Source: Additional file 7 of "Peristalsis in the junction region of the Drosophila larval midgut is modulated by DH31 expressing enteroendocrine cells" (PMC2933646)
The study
The authors look at the junction between the anterior midgut and the acidic region of the Drosophila larval midgut. They test whether enteroendocrine cells there that express the peptide hormone DH31 have a role in gut movement, using cell ablation, a Dh31 mutant and light activation.

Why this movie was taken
It is the wild-type reference for movies of ablated and mutant guts. The midgut was dissected in S2 cell medium and mounted under a raised coverslip to avoid compression. It is a single greyscale transmitted-light view (20x dry objective) with no fluorescent marker. The caption says remains of muscular tethers project from the midgut to the left; they are not obvious in the first and last frames. Images were taken at 2 per second, covering 50 s, played at 4 per second and looped three times, so the same events repeat. No clock, scale bar or orientation label is visible. The file was identified by its number; the exact strain and temperature treatment are not stated.

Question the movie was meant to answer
Does the gut wall in this region move, and if so how, where and how often?

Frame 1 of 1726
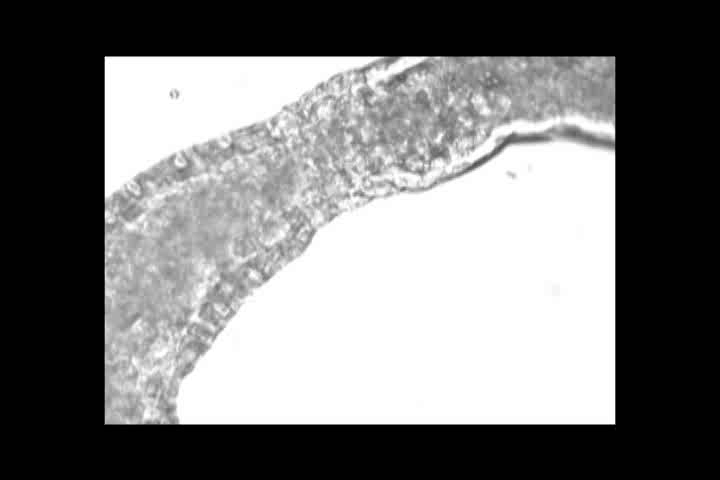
The larval midgut is a tube of epithelium wrapped in visceral muscle, with circular fibres that narrow it and longitudinal fibres that shorten it. Large enterocytes digest and absorb, while scattered enteroendocrine cells release peptides. In adult flies, DH31 acts on visceral muscle and stimulates gut contractions (PMC6138423); here the authors ask whether DH31 cells at the border between the anterior midgut and the acidic region help drive local movement. The isolated gut has probably lost most central nervous input, so any movement should come mainly from the muscle's own activity and from local signals. This wild-type gut sets the baseline for the ablated and mutant guts.

At this moment the lumen is open, but the tube has a shallow waist where both walls dip in, about a tenth narrower than the stretches beside it. Slight circular muscle tone, a squeeze in progress or a fixed fold would all look like this in one still image. In the wider limb, large epithelial cells with pale round inclusions, perhaps nuclei or vacuoles, form a thick wall around granular lumen contents. The smooth, sharply refractile edge of the other limb probably means that the wall there lies out of the focal plane, so it should not be read as a different gut region. The junction is normally marked by muscular tethers, which attach close to the DH31 cells at a curve of the gut (PMC11584180). No tether is clear here, and nothing shows which end is anterior.

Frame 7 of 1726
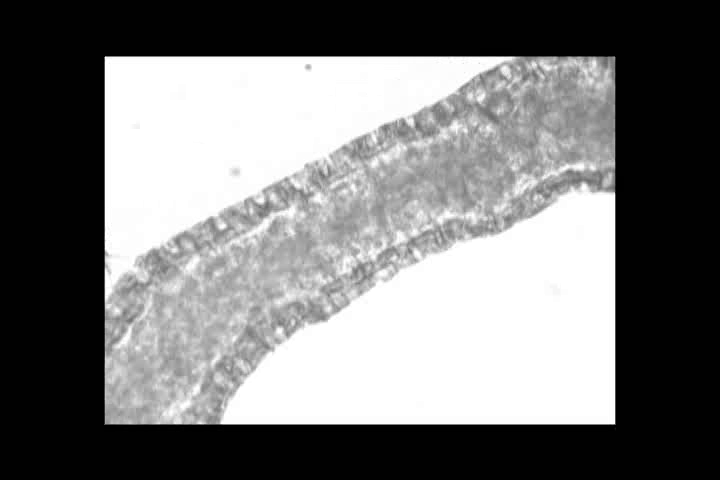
Gut contraction probably does not explain this change. If the three loops fill the file, only about one acquired image, roughly half a second, separates the two views. In that step the whole visible stretch of gut is replaced, and the loose particles around it change too, so a jump in the sequence or a shift of the preparation is more likely than a muscle stroke. Real muscle action cannot be ruled out, but it cannot be measured from this pair.

The new view shows the wall better. Large epithelial cells, probably enterocytes, line both sides of a continuous, open lumen packed with granular contents. The waist is gone, and no ring of circular muscle is visibly closing the tube, although the concave side dips gently toward the far end. The cells' closely packed, finely pleated outline could reflect longitudinal muscle tone or simply their shape.

Faint strands beside the bend at the opposite end may be tether remnants. If so, they put the junction near this bend, because the tethers attach beside the DH31 cells where the gut curves (PMC11584180).

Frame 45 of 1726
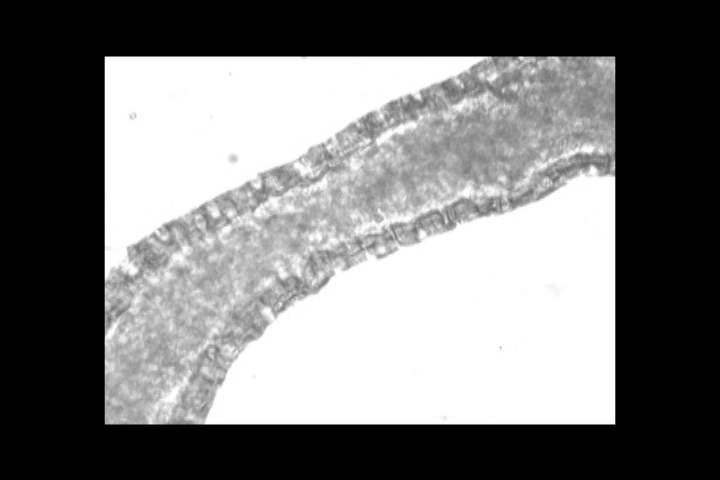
Circular visceral muscle makes a shallow squeeze that starts near the bend and moves along the gut. Over roughly three seconds, if the loops fill the file, the concave wall first thickens and darkens near the bend, then folds within about half a second into a sharp notch, and the tube there becomes about a tenth narrower. By the current frame the notch has largely opened, while the narrowing now reaches mid-segment, where the convex wall dips opposite a small concave step. Clefts also separate blocks of epithelial cells, perhaps where circular fibres press in, although a focus change could sharpen them.

Cells near the bend slide a little toward it, while cells farther along hardly move or go the other way. The narrowing therefore advances against the tissue, which sliding or drift cannot explain, and longitudinal fibres beside the bend are probably shortening too. Neighbouring fibres contracting in turn would explain the advance, as in peristalsis, though separate local twitches remain possible.

The lumen stays open, and I see no clear bolus being pushed along. These small steps support my view that the earlier wholesale replacement was a jump. One squeeze cannot yet establish a rhythm or a role for DH31 cells.

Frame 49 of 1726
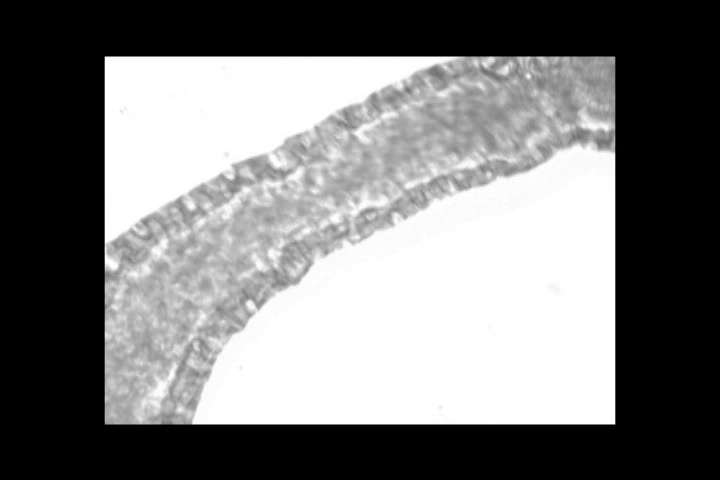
Within about half a second the visceral muscle carries the squeeze to mid-segment and pulls the gut bodily. The tube is now about a tenth narrower from mid-segment to the far end, and deeper still at a cleft in the convex wall that faces the concave step. Near the bend its width changes little. Circular fibres shortening around the narrower part would explain this, while a simple slide of the preparation would not. Recognisable cell blocks and clefts have also moved along the gut axis, away from the far end and toward the bend, by roughly an eighth of the tube's width. Longitudinal muscle, perhaps partly outside the view, is probably pulling this stretch, or the whole gut may be sliding.

The clefts between cell blocks look softer, but focus has changed too, so I would not read this as cells relaxing. Faint oblique bands across the narrowing end could be folds raised by circular fibres, or motion blur. The lumen stays open, and no closed ring or travelling bolus appears. Squeeze and pull together look like one contraction, but its repeat interval is still unknown.

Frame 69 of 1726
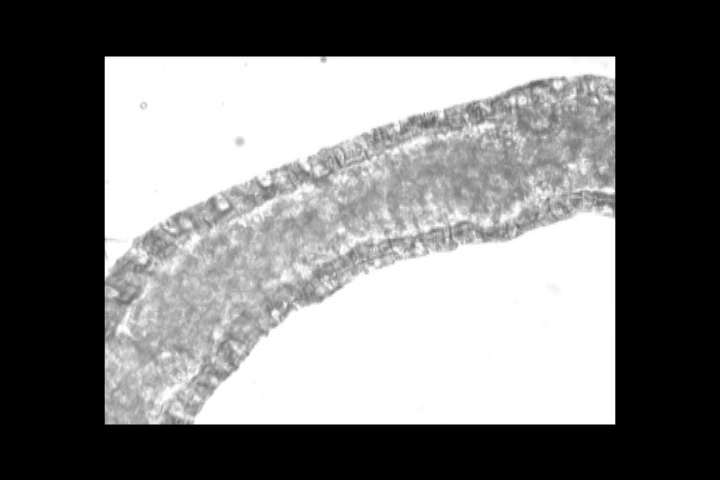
The gut completes a pull-and-return stroke and the squeeze lets go. The tissue first slides farther toward the bend, taking the convex wall near the far end out of view, then reverses past its starting position over roughly a second. Longitudinal visceral muscle shortening and then relaxing, probably partly outside the view, would explain this; tension from a neighbouring loop could also swing the segment passively. A one-way drift of the preparation now looks unlikely.

As the stroke reverses, the mid-segment cleft and step disappear, the far part swings toward the concave side, the bend opens out, and the tube ends roughly a tenth wider. Circular fibres are probably relaxing, perhaps helped by returning contents that stretch the wall. Both walls of the far end are now visible, with an open lumen and no constricting ring.

A faint strand beside the bend may be a tether remnant. The sequence so far is fold, squeeze, pull and release, but one sequence cannot establish a rhythm.

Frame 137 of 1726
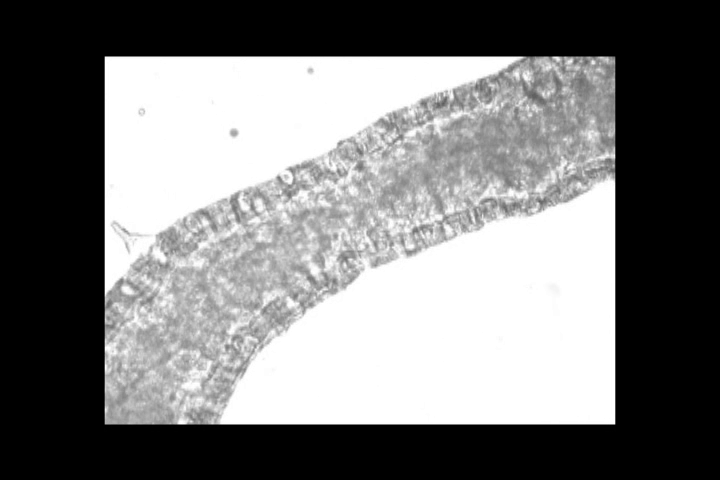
The gut wall stays fairly quiet for about two seconds, then the whole segment swings. It first moves toward its concave side by roughly a fifth of its width, farther than the loose particles, and returns within about a second to settle nearer the convex side. The bend ends closer to the far end, and the far concave wall is straighter. Longitudinal muscle, probably partly outside the view, or a neighbouring loop could swing it; a circular squeeze does not explain it, because the lumen stays open. The whole gut goes out of focus mid-swing, as if it lifted or the focus was reset, so the bright walls and smooth dark outlines are not evidence of contraction or of a different gut region.

The faint strand beside the bend is now a forked stub on the convex wall, moving with the tissue. This strengthens the case for a muscular tether remnant, and so for the junction lying at this bend: the tethers attach to the longitudinal gut muscles beside the DH31 cells where the gut curves (PMC11584180). In the intact larva the tether probably transmits tension here, but its cut end can no longer anchor it.

In the last second the narrowing begins again. The tube becomes slightly narrower by the bend and then farther along, while clefts separate cell blocks beside a small concave step. This repeats the start of the first squeeze, about eight seconds later.

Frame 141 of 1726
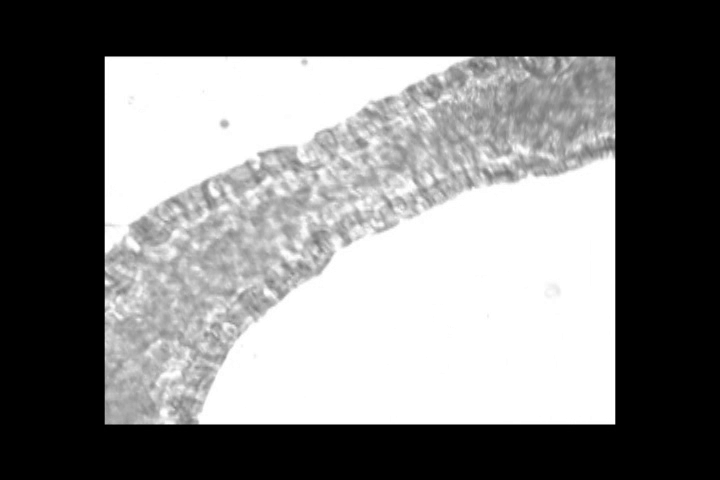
The visceral muscle gives this segment a short combined squeeze and pull, the same pairing seen about eight seconds ago. In about half a second the waist moves from near the bend to mid-segment, where the tube loses between a tenth and a fifth of its width, and the far part narrows as well. The concave wall swings inward farther than the convex wall moves away. Circular fibres shortening there would explain this, since sliding or bending would shift both walls about equally.

Nearer the bend the width hardly changes, but the concave step sharpens and a notch appears on the convex wall roughly facing it, as a shallow ring of contraction would produce. Cell blocks and the tether stub slide toward the bend, farther than the loose particles shift, so longitudinal tension probably acts too. The waist advances while the tissue moves the opposite way, so it is not simply carried along. Fine bands now cross the narrowed part and may be folds in the squeezed epithelium, though motion blur could produce them.

The lumen stays open. This second squeeze with the same order strengthens the case for a short travelling contraction of circular muscle that starts near the tether-bearing bend.

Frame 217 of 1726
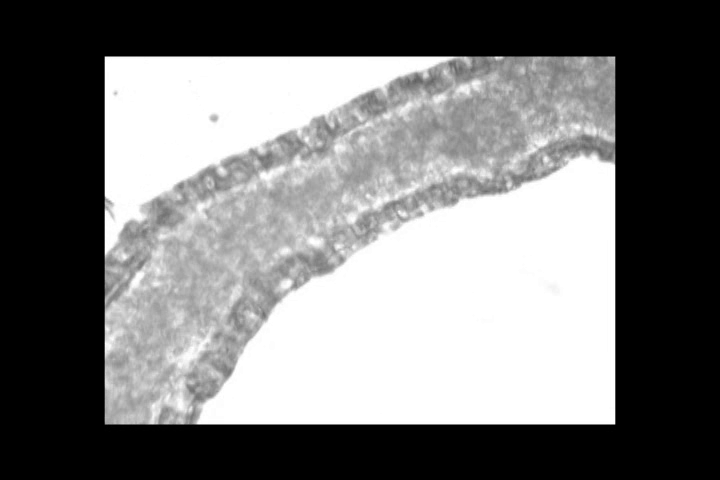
The visceral muscle completes another stroke and then largely rests. The segment swings toward the convex side for about a second and returns within roughly another; the doubled outline mid-swing is two blended images. It then stays nearly still for about three seconds before a smaller shift the same way, in which loose particles move too, so drift may contribute. Brief strokes separated by pauses fit intermittent muscle activity, although a regular interval is not established.

The far part ends slightly wider, as circular fibres would allow by relaxing. The cross-bands I thought might be folds vanish once the tissue stops, so motion blur now explains them better. A hollow in the concave wall at the far end persists, perhaps the flank of a sustained constriction or a fixed bend.

At rest, a bright margin separates the enterocytes from the food column, probably marking the peritrophic matrix. The dense contents keep their place along the wall, so these strokes have not visibly propelled food.

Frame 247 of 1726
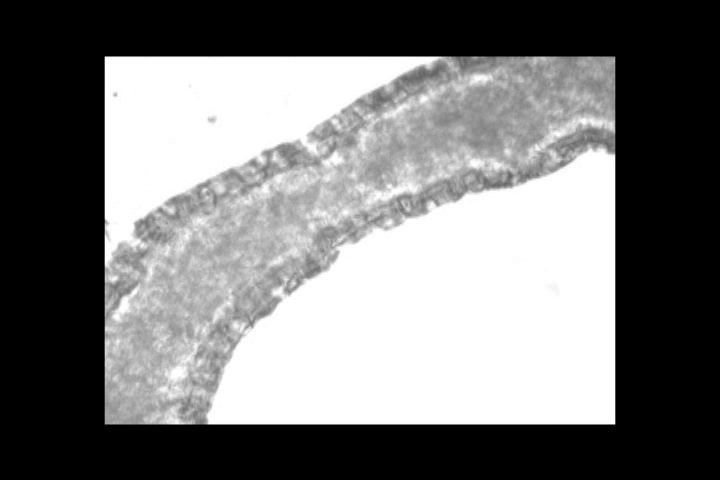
The circular visceral muscle squeezes the segment for a third time, in a shallow ring that shifts along the gut. Over about two and a half seconds, the concave wall first gains an angular fold below the bend. The bend then rounds sharply inward within about half a second, while clefts split the convex wall into cell blocks. Finally, a notch cuts the convex wall midway along the segment, roughly opposite a fresh step in the concave wall. The tube is perhaps a sixth narrower there.

An enterocyte with a pale inclusion in the convex wall moves much less than this, and toward the bend rather than with the waist, so sliding tissue cannot explain the new indentations. Successive circular fibres contracting from the bend toward the far end probably can, although separate local twitches remain possible. The waist advances by nearly half a tube width in about half a second. This is the clearest view yet of a short travelling contraction, and it follows the second squeeze by about nine seconds and the first by about seventeen.

The lumen stays open. Its contents look paler beside the constriction and denser beyond it, perhaps from local displacement, but net transport is not shown.

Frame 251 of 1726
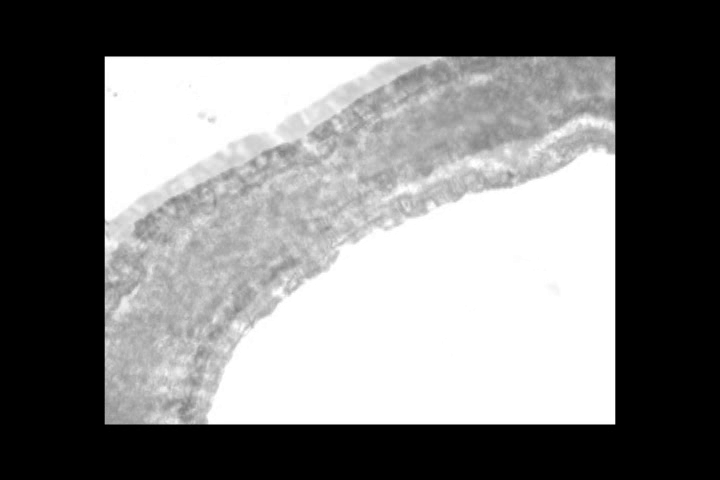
The segment is being pulled bodily toward its convex side in another fast stroke, within about half a second, while its local indentation holds. This frame blends the old and new positions, so the faint second convex wall is the displaced gut rather than another tissue layer, and the paler concave wall is not thinning epithelium.

The displaced convex wall still carries a pale cleft, probably the earlier notch, shifted toward the bend. The tissue moves much farther than the nearby loose particles, which argues against drift alone. Longitudinal visceral muscle, probably contracting partly outside the view, or a neighbouring loop could supply the pull. Circular fibres may stay contracted at the cleft, although a passive fold would also travel with the tissue.

In this step the indentation is carried along with the tissue and no longer advances toward the far end. The travelling part of the contraction therefore seems to end at mid-segment before the pull, as in the two earlier sequences. The overlap prevents a reliable measurement of narrowing or food movement.

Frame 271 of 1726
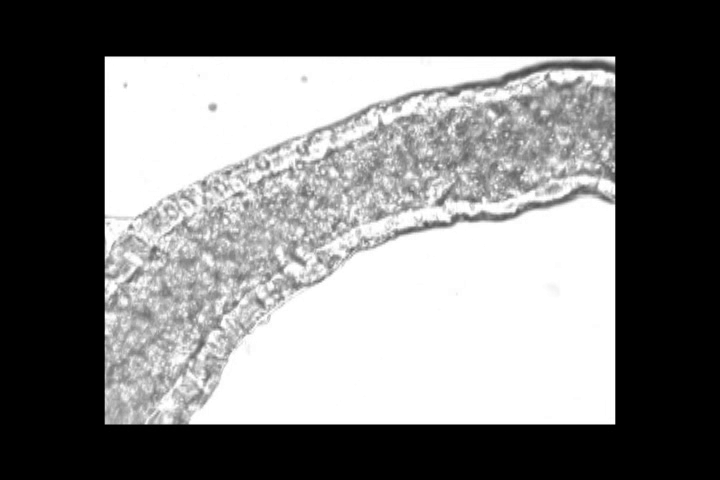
The visceral muscle completes a pull and release in about two seconds, and the indented segment reopens. The gut first swings farther toward its convex side, uncovering particles that then stay put while it swings back over them, so this is tissue movement and not drift. The convex wall ends near its starting place, but the concave wall settles farther out, leaving the middle roughly a tenth or more wider. The convex notch, still present early in the stroke, is gone. Relaxing circular fibres would explain both, with returning contents perhaps helping to stretch the wall. Focus also changed, so the bright walls and dark outlines say nothing about muscle tone.

The concave hollow at the far end sharpened into a kink during the pull and opened afterward, while the wall opposite bulges outward. It is therefore probably a flexible bend, not the sustained constriction I had considered.

A fine strand meets the convex wall near the bend, again fitting a tether remnant.

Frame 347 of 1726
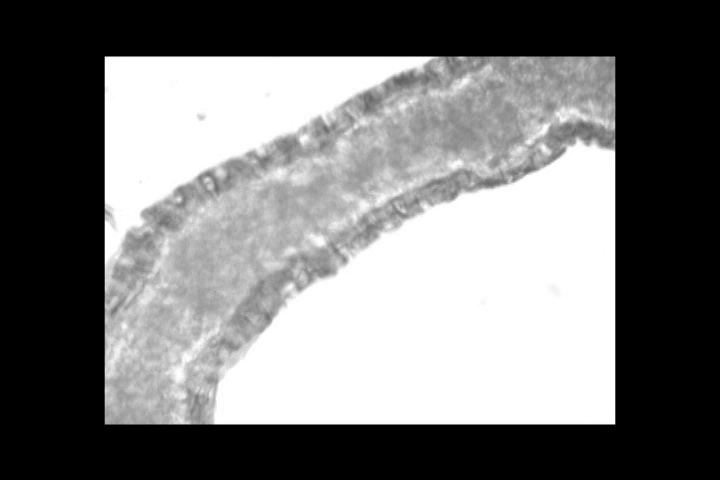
The muscle swings the gut, rests, then begins another short stroke. Over about two seconds the far end moves toward its convex side and its concave kink deepens. Longitudinal shortening, probably partly out of view, would explain this better than a squeeze, because the tube's mid-width changes little. The segment then stays nearly still for about three seconds, with the kink held and its outer surface finely pleated. Sustained local muscle tone is therefore possible again, although a bent loop at rest would look similar and the opposite wall is hidden.

In the last second or two the tissue shifts toward the far end and back, and the concave wall bunches and turns angular below the bend. Similar folding came before the earlier squeezes, so a fourth may be starting at the same site, beside the tether-bearing bend.

Separate wall blocks and pale cell inclusions are clearer largely because focus changed. The lumen stays open, and the denser food beyond mid-segment stays largely in place, so propulsion remains unseen.

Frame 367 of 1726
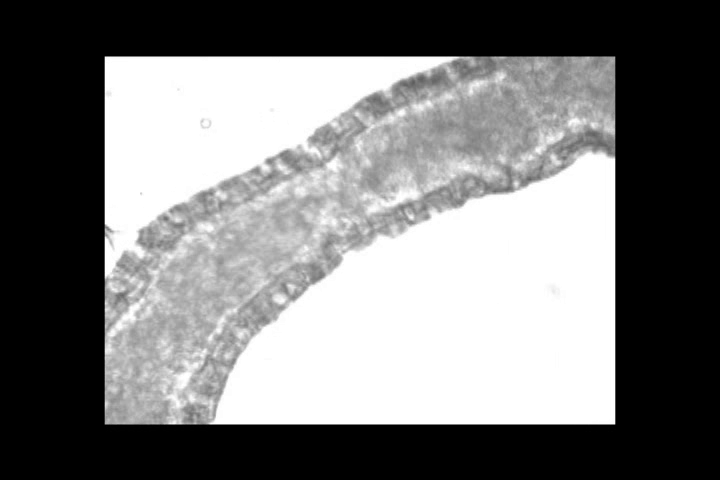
The circular visceral muscle squeezes again, at what appears to be the same site as before. Over about a second and a half, the angular fold below the bend rounds inward while a cleft opens in the convex wall there. A notch then cuts the convex wall midway along the segment, facing a concave step. The tube narrows by about a tenth there, and its lumen more clearly, without closing. The enterocyte with the pale inclusion moves toward the bend while the new notch appears farther from it, so sliding cannot explain it.

The order matches the three earlier squeezes, the last of them roughly ten seconds ago. This strengthens the reading of a short travelling contraction, from bend to mid-segment; successive local twitches would look similar. The gaps so far, about eight, nine and ten seconds, are close enough to suggest a loose rhythm, which three gaps cannot confirm.

On the bend side, contents look streaked along the gut axis while the walls stay sharper, so food may be shifting locally, though net transport is unproven. The far kink opens somewhat, weakening the case for sustained tone there.

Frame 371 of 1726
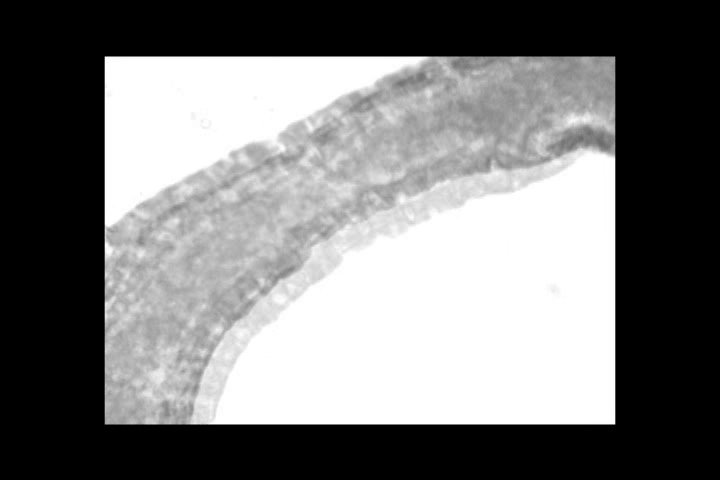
The visceral muscle follows the squeeze with a fast bodily pull, as it did after each of the three earlier squeezes. Within about half a second, the middle of the gut swings toward its convex side and the bend, while nearby loose particles move much less, so tissue movement explains this better than drift. Longitudinal fibres shortening, probably partly out of view, could supply the pull just after circular fibres indent the wall; whether one triggers the other is a guess. Four repeats of this order point to a coordinated contraction sequence, although its timing need not be regular.

The cleft in the convex wall is carried toward the bend, so in this step the indentation has neither advanced farther nor clearly relaxed. The concave kink at the far end shifts little, as if the segment pivots there. Old and new positions are blended here, so the pale outer strip is not thinned epithelium, the dark kink is overlapping wall rather than proof of muscle tone, and neither narrowing nor food transport can be judged reliably.

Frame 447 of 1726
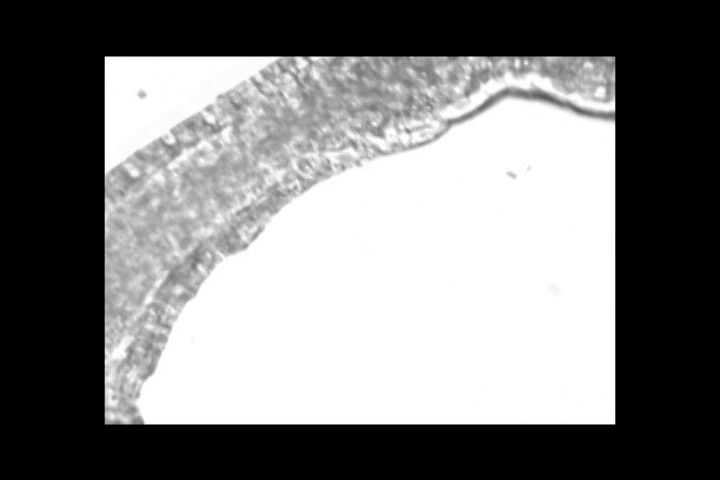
The circular muscle repeats its squeeze-then-pull sequence a fifth time. The earlier pull first releases: the middle of the gut swings back toward its concave side and the convex notch disappears. An angular fold then forms below the bend. Over the next second or two the bend rounds inward, clefts open in the convex wall, and the narrowing passes from the bend to mid-segment, where the tube loses roughly a tenth or more of its width. Within another second the segment is pulled toward its convex side, as the current frame shows, while a loose particle near the concave wall stays put.

The gap from the fourth squeeze is only about six seconds, against eight to ten before it. The sequence therefore recurs without a fixed interval, as intermittent local muscle activity would allow.

During the squeeze, contents near the far end streaked along the gut axis beside sharp walls, so food probably shifts locally, without proven net transport. The far kink opened during the squeeze and deepened again with the pull, which fits a flexible bend. The sharp fold now visible below the bend could start another cycle.

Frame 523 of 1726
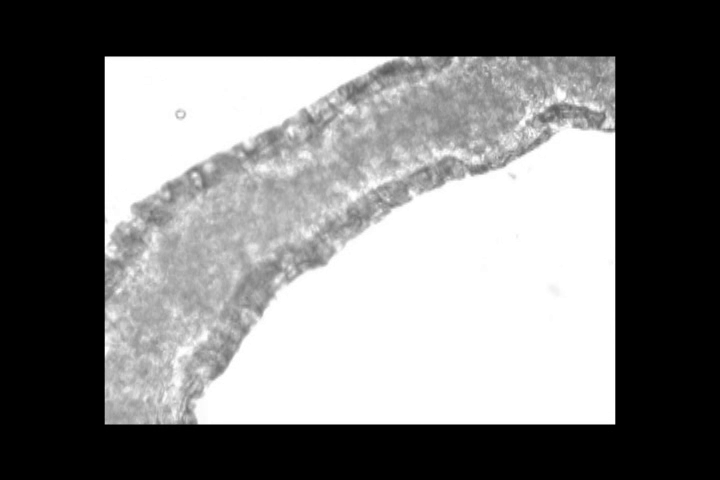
The visceral muscle releases its fifth pull, rests, and now seems to begin a sixth cycle. In about a second the whole segment swings back toward its concave side, covering a stationary particle beside that wall, so the tissue has moved rather than the preparation drifting. Relaxing longitudinal fibres and elastic recoil probably both contribute. The gut then lies almost still for about three seconds, with smooth walls, an open lumen and the denser food keeping its place near the far end.

Over the last second or two, the concave wall below the bend turns angular again and pulls inward at its lower edge, while blocks of cells stand out more sharply in the convex wall. This change of shape came before each earlier squeeze, which supports a recurring contraction site near the bend, though mid-segment narrowing is not yet clear.

The fold I flagged as a possible new start was simply carried out of view as the gut swung back, so it did not lead directly to a squeeze.

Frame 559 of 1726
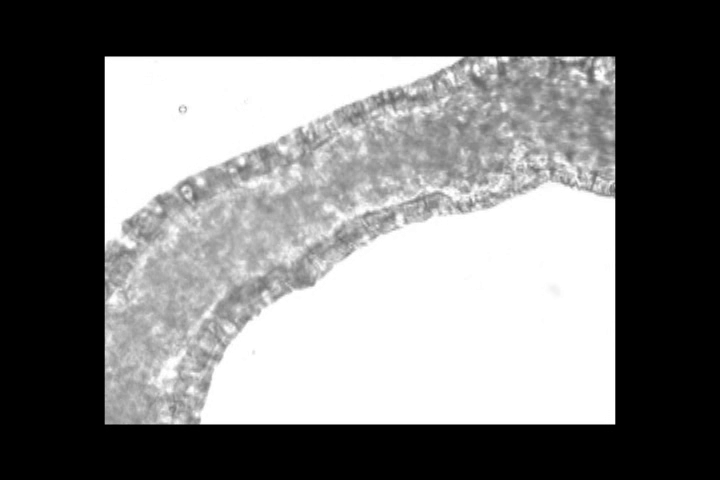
The fold I read as a sixth cycle starting releases without a clear mid-segment squeeze. Within about half a second the concave wall below the bend begins to smooth, and the gut then rests for about two seconds with its shape held. Folding there is therefore not a reliable first step, and some local twitches probably die out or stall.

A fast stroke follows, starting gently and reaching full size within the last half-second. The far end swings strongly toward the concave side and its kink opens, while tissue near the bend shifts much less and the loose particle hardly moves, so this is not drift. Mid-segment width barely changes, so longitudinal fibres or a neighbouring loop, probably beyond the view, explain it better than circular squeezing here.

At the far end the food is streaked along the gut axis beside sharper walls, so contents are probably surging there, perhaps pushed by a contraction out of view. Direction and net transport remain unknown. A sharper cleft at the bend could herald another squeeze, though refocusing contributes.

